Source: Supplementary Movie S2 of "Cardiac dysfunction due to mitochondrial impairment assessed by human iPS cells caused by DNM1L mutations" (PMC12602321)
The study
The authors made induced pluripotent stem cells from two children carrying DNM1L missense mutations, turned these and healthy-donor iPS cells into cardiomyocytes, and compared mitochondria, calcium handling and beating. DNM1L encodes Drp1, a protein of mitochondrial division.

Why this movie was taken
It belongs to a set filming beating cardiomyocytes before and after isoproterenol (0.03, 0.1, 0.3 and 1.0 µM, about 5 min at each dose), used to speed up beating. The file does not say which cell line or dose it shows; if the 15 movies run control, patient 1, patient 2 with rising dose, this one would be control cells at 0.03 µM, but that is unsure. One phase-contrast panel with black side borders, no fluorescent marker; brightness is not a reporter. Recorded with a 4× objective at 150 frames/s for 10 s; the playback rate of this file is not stated. Scale bar 200 µm.

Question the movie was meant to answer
How do the cells move as they beat, how often, and how fast are contraction and relaxation?

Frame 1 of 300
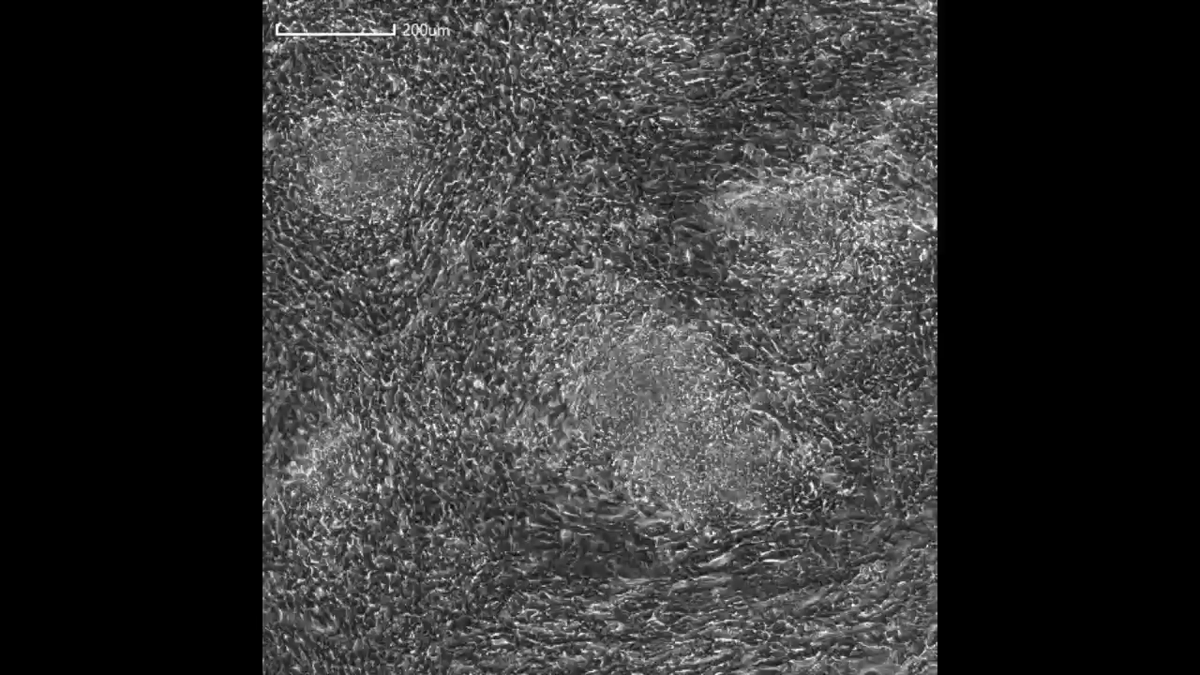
These iPS-derived cardiomyocytes form a nearly continuous sheet whose cells probably beat as one unit, because in such cultures gap junctions pass each action potential to neighbours and adhesion junctions pass on the pull. Normally, spontaneously depolarising cells trigger the beat: calcium enters through L-type channels, releases more from the sarcoplasmic reticulum, and lets myosin pull on actin. Relaxation follows as SERCA and the sodium-calcium exchanger clear the calcium. Both crossbridges and SERCA consume ATP, largely mitochondrial, which is why a defect in Drp1-driven mitochondrial division might alter beating. Isoproterenol tests the reserve: β-adrenergic receptors raise cAMP, and PKA speeds pacing, calcium entry and calcium reuptake, so beats should come faster and relax sooner. The cell line and dose here are unconfirmed.

The sheet is dense, with no obvious large gaps. Cells lie elongated and locally aligned in the lower part and along curved bands around several paler, granular patches, which are probably thicker, multilayered cell mounds. Such mixed alignment means shortening may pull in different directions from place to place, and the mounds may move differently from the thinner sheet. Without a second frame, the sheet could be at rest or mid-contraction; its beating, rate and drug response cannot yet be judged.

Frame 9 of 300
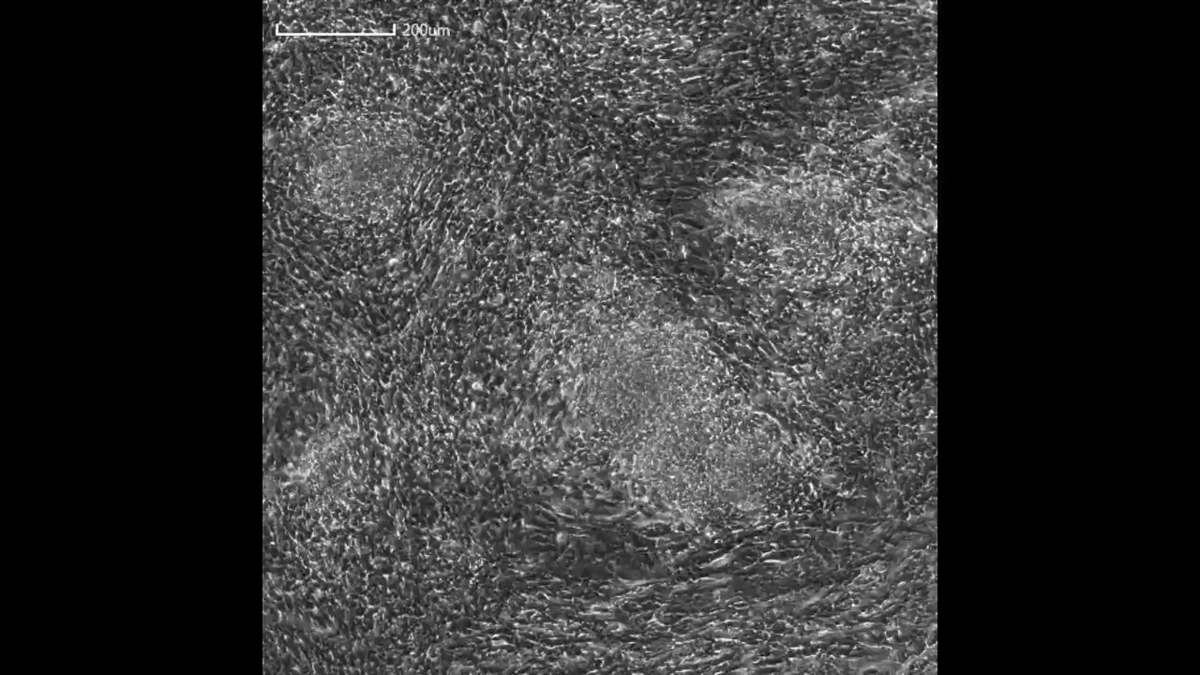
The sheet most likely relaxes here from a contraction that was already under way when the recording began. Cells in the strip between the large central mound and its neighbour first hold still, then slide about 9 µm outward from the central mound's flank and stop. Cells on the mound's opposite side slide outward by a similar distance at the same moment, so this is a whole-sheet movement, not a local one. The mounds themselves shift by less than 2 µm, and opposite movements on the two sides rule out drift of the culture.

A brief hold, then a rapid outward slide that settles, fits falling calcium, crossbridges letting go and stretched neighbours pulling the tissue back. Cells lengthening outward at the start of a beat is less likely, since shortening should draw tissue together. If the 300 frames span the full 10 s, most of the slide takes about 0.1 s and reaches roughly 100 µm/s. Rate and any isoproterenol effect remain unknown.

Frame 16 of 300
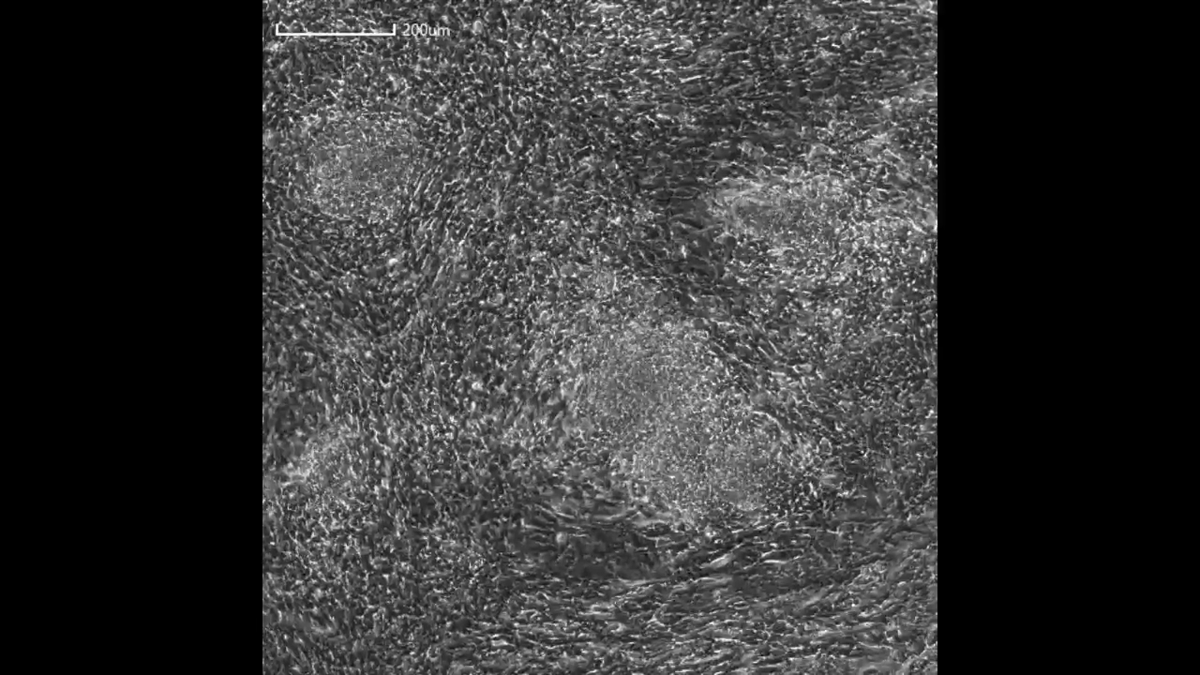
The sheet is most likely resting between beats. Cells on both sides of the central mound, including the strip beside its neighbour, hold the positions they recoiled to, settling by only a few tenths of a micrometre, and neither the mounds nor the aligned bands shorten. The large outward slide has not reversed, which supports reading it as the end of a relaxation. A sustained contraction held still is possible but unlikely, and a full beat is needed to settle it.

In resting cardiomyocytes, low cytosolic calcium lets troponin and tropomyosin keep myosin off actin, while SERCA holds calcium in the sarcoplasmic reticulum. In spontaneously beating iPS-derived cells, HCN current and sodium-calcium exchange help drift the membrane toward threshold; isoproterenol normally steepens that drift and shortens the pause. If the file spans the full 10 s, this stillness lasted about 0.23 s, too little to give a beat rate.

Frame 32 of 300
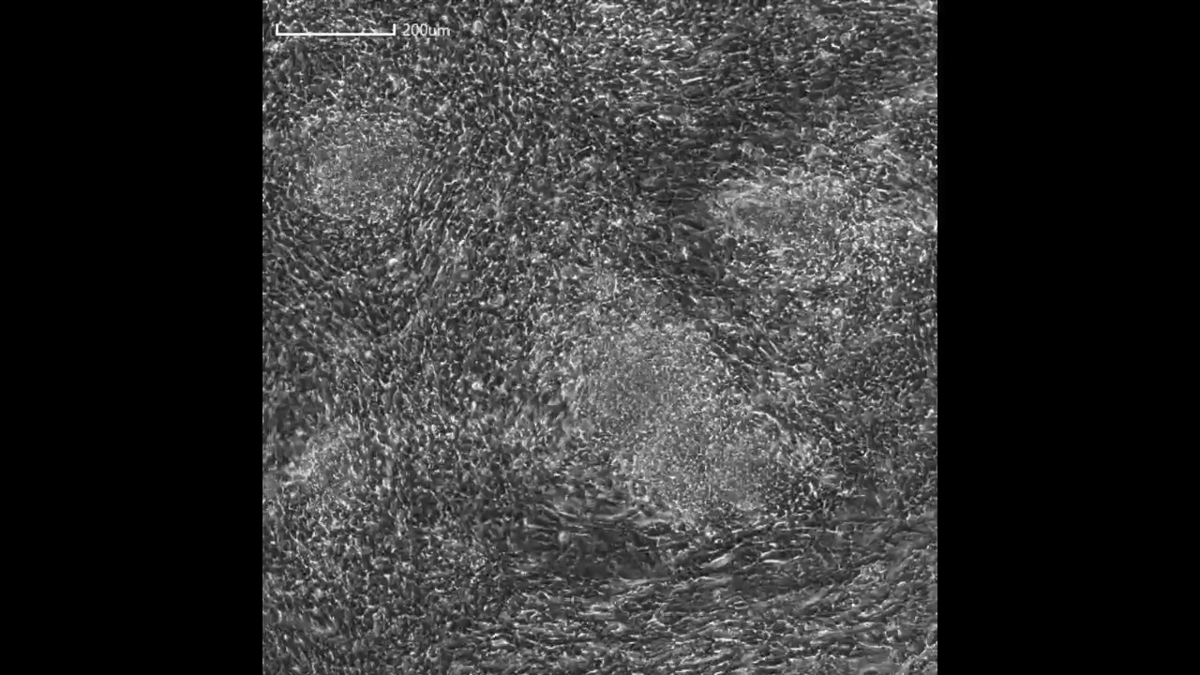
The sheet stays at rest for most of this interval and then begins a beat at its very end. Cells around the central mound keep the same positions up to the last frame, when those in the strip beside the neighbouring mound and those on the mound's opposite flank both jump about 3 µm toward the central mound. The start is abrupt: no creep or gathering tension is visible beforehand.

Such a sudden, nearly simultaneous start on two sides fits an action potential crossing the whole field faster than one frame. In comparable iPS-derived sheets conduction is about 0.2 m/s (PMC7511828), which would cross this field of roughly 1.1 mm in about 5 ms. Calcium entering and released from the sarcoplasmic reticulum would then switch on crossbridges almost everywhere together. If the file spans the full 10 s, the rest since the earlier recoil lasted about 0.8 s, the pause in which pacemaking currents probably carried the membrane to threshold. One onset gives no rate, and no isoproterenol response can be read yet.

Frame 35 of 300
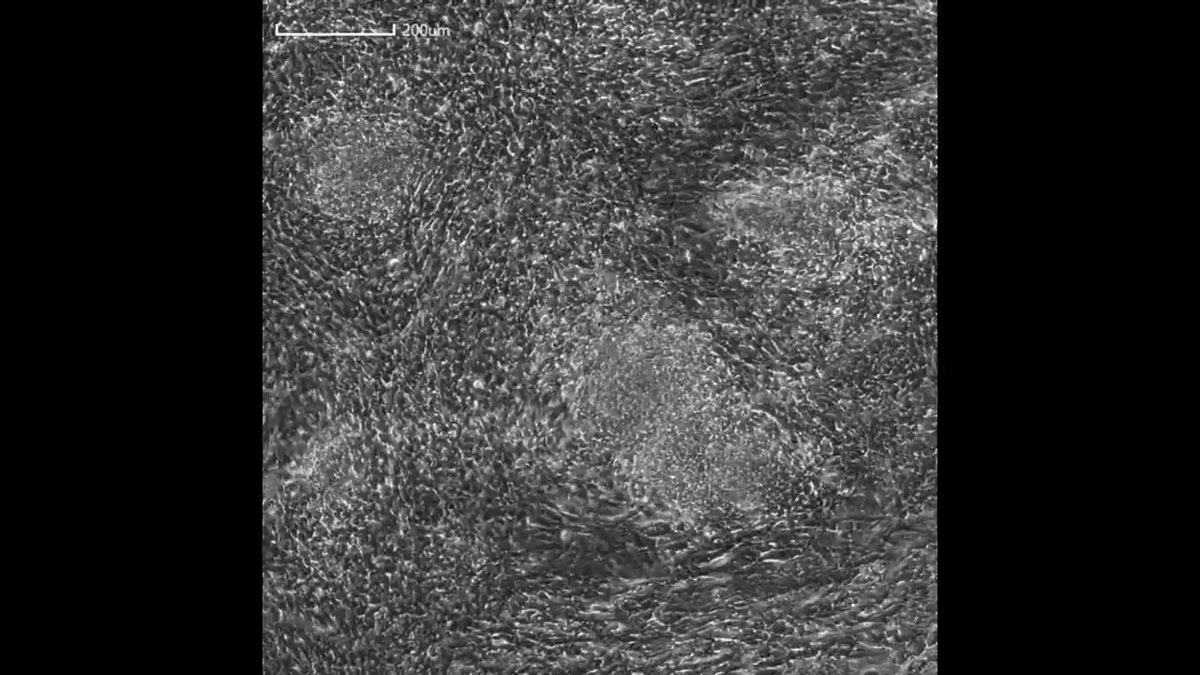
The sheet carries its contraction almost to its peak. Cells in the strip beside the neighbouring mound are pulled on from about 3 to nearly 10 µm from their resting place, moving obliquely toward and along the central mound's flank. Cells on the mound's opposite side move almost 9 µm toward it from the other direction. The mounds shift less than 2 µm and the aligned band below about 2 µm, so the tissue converges on a nearly fixed centre. The smooth patch at the mound's edge is a compression effect, not a gap opening.

Calcium bound to troponin lets myosin pull, and adhesion junctions pass that pull between cells. The most mobile cells need not be the strongest: they may be carried by shortening nearer the mound, which could be a strong contractile centre or a stiff anchor. If the file spans the full 10 s, the strip peaks near 100 µm/s and the stroke is slowing by this frame, as force comes to balance the stretched tissue. Recoil would confirm a twitch.

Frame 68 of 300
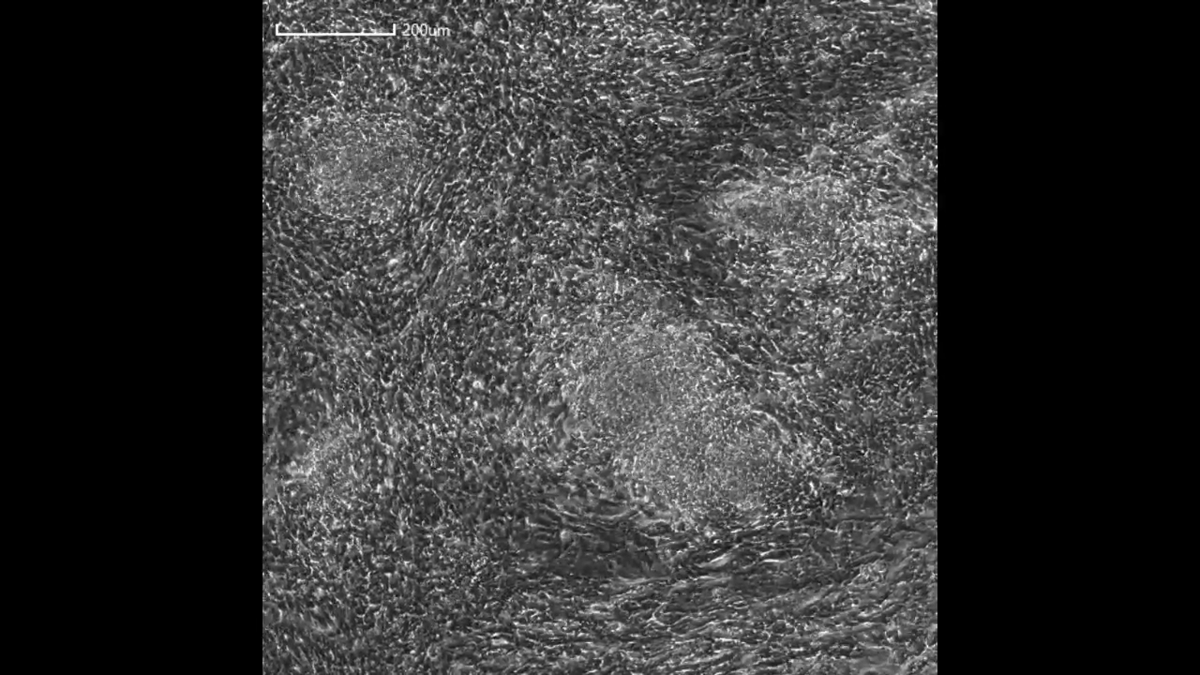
The sheet finishes one twitch, rests and enters the next. Cells in the strip beside the central mound reach nearly 10 µm of displacement, spring back almost completely within about 0.15 s and keep that resting position. By the current frame they have again moved about 8 µm in the same direction and are still shortening. The opposite flank does the same in step. Mounds and aligned bands keep their arrangement, so the tissue itself is unchanged.

The return fits calcium uptake by SERCA and export by the sodium-calcium exchanger, with crossbridges detaching and stretched neighbours pulling the strip back. If the file spans the full 10 s, the twitch lasted about 0.2 s at half height, the rest about 0.8 s, and the two onsets lie about 1.13 s apart, or 53 beats per minute. The relaxation that opened the recording fits that spacing. No extra beat interrupts the pause. Without a recording before the drug, this rate alone says nothing about isoproterenol.

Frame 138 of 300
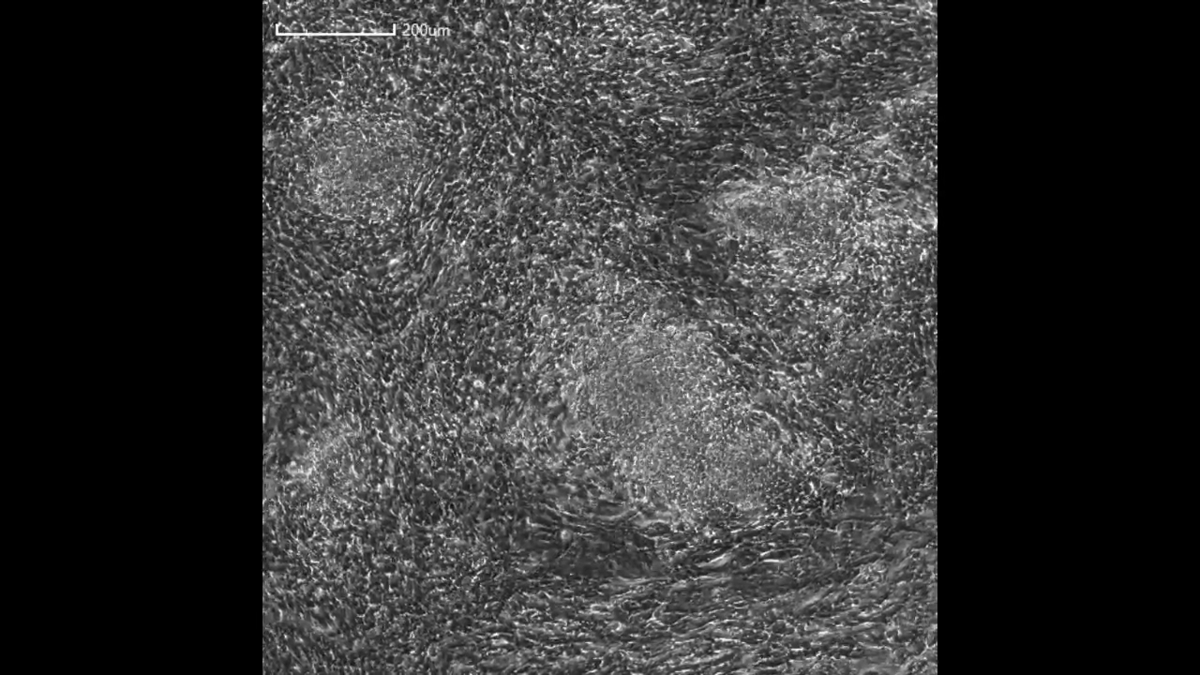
The sheet is beating steadily, with no sign of changing rate or reach. It finishes the twitch that had begun, completes a whole further twitch, and reaches the peak of the next at the current frame. Cells in the strip beside the central mound travel about 9.6–9.7 µm toward the mound in each, recoil, and hold one resting position for about 0.8 s between beats. The opposite flank follows in step, and mounds and bands keep their arrangement.

Onsets recur about every 34 frames, or 53 beats per minute if the file spans 10 s. Such even spacing suggests one dominant pacemaking region, with calcium cleared fully enough between beats for complete mechanical rest. Most parts of the sheet that move strongly start within about half a frame, roughly 15 ms, of each other, so propagation is too fast here to show where the beat arises. Equal displacements argue against alternation or fatigue over these seconds. Neither mitochondrial reserve nor the isoproterenol response can be judged from one steady rate.

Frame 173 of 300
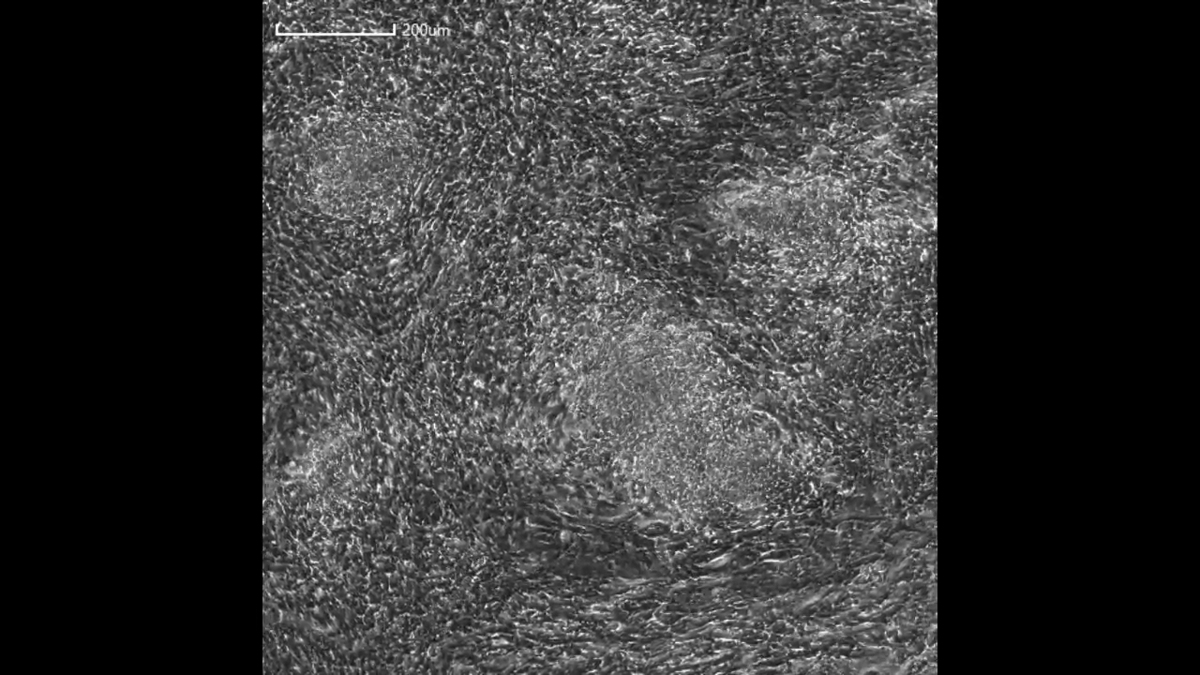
The sheet recoils, rests and contracts again, and the current frame falls just after the peak of that new twitch. Cells beside the central mound spring back within about 0.2 s, hold their resting position for more than 0.7 s, then move nearly 10 µm toward the mound in about 0.15 s and have just started to ease back. If the file spans 10 s, the spacing is still about 53 beats per minute, and no extra beat falls in the pause.

Contraction plus relaxation takes about 0.3 s, roughly a quarter of the cycle. The long, flat rest suggests that SERCA and sodium-calcium exchange finish lowering calcium well before pacemaking currents reach threshold, so pacing rather than slow relaxation probably sets this rate. Isoproterenol would normally shorten that pause, but one steady rate cannot show its effect. Steady beating here shows that ATP supply meets this workload, not how much mitochondrial reserve remains.

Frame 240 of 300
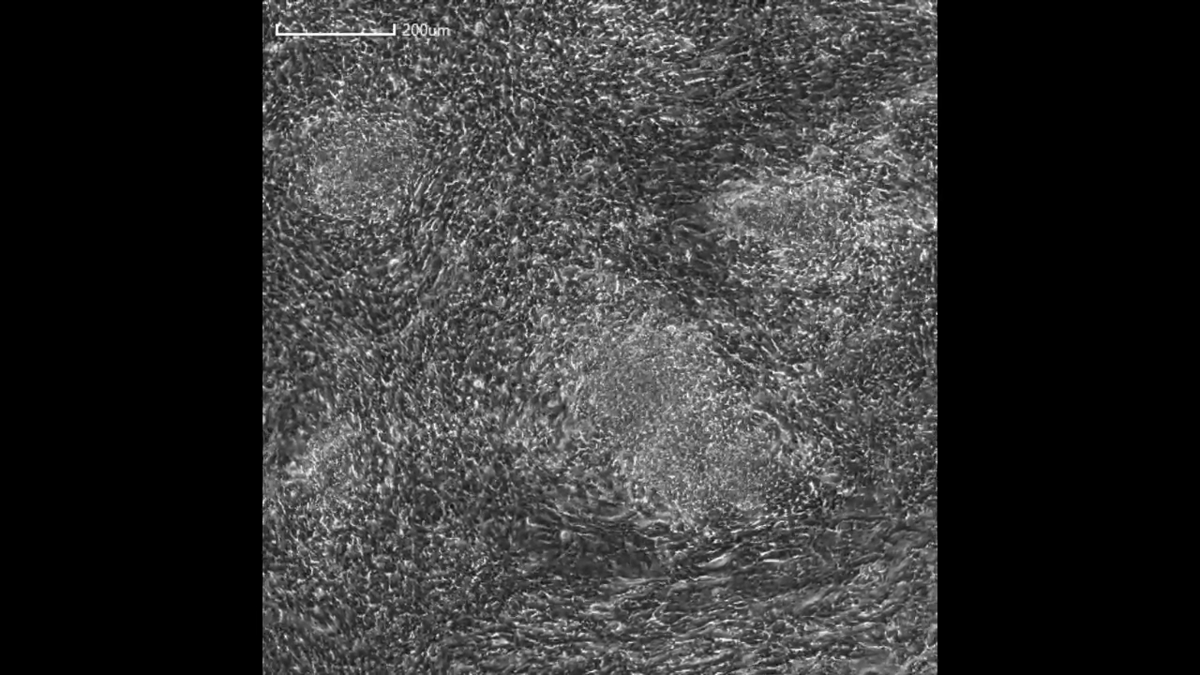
The sheet keeps its rhythm and its reach across about two more beats. It relaxes, completes one full twitch, rests for over 0.7 s and contracts again, so that the current frame catches the peak. Cells in the strip beside the central mound travel 9.5–9.6 µm each time, as before. Onsets still fall about 34 frames apart, or 53 beats per minute if the file spans 10 s.

Such regularity over roughly six beat intervals suggests that one pacemaking region still captures the tissue. It also suggests that the sarcoplasmic reticulum releases and recovers a similar calcium load each time. Rising resting calcium would probably leave residual tension and prevent full recoil, but cells return to the same place within about 0.1 µm. The mounds and aligned bands keep their arrangement, so the movement remains reversible deformation. Steadiness at one rate cannot reveal the isoproterenol response or a Drp1-related limit on mitochondrial reserve.

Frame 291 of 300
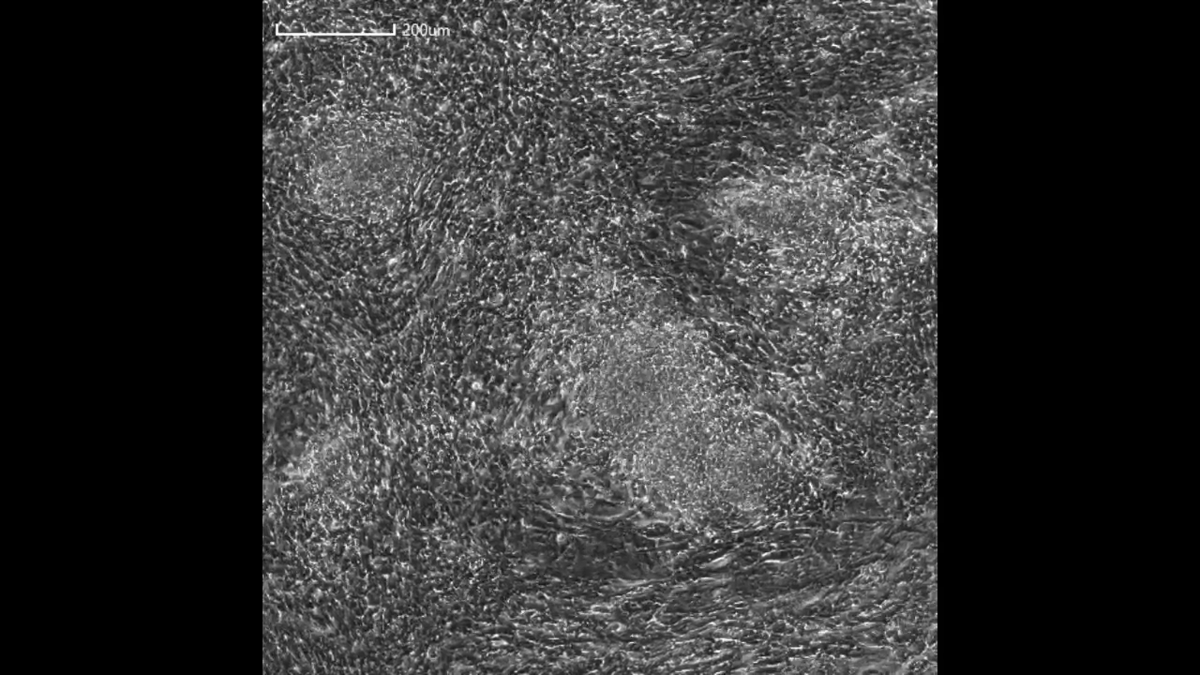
The sheet completes another twitch and is now at rest, between beats. Cells in the strip beside the central mound recoil, pause, pull in again about 34 frames after the previous onset by 9.5 µm, then spring back and stay there for about 0.4 s. Cells on the mound's opposite flank do the same from the other side, so contraction draws the surrounding tissue inward. If the file spans 10 s, the rate is still about 53 beats per minute, and the next beat would fall after the recording ends.

Recoil is almost as fast as shortening: both pass most of their course in about 0.1 s and peak near 100 µm/s. That suggests prompt calcium removal and crossbridge detachment, with elastic recoil of stretched neighbours probably helping. The cells generating the force cannot be identified from movement alone, because neighbours carry one another. Isoproterenol's effect still cannot be judged from this recording alone.

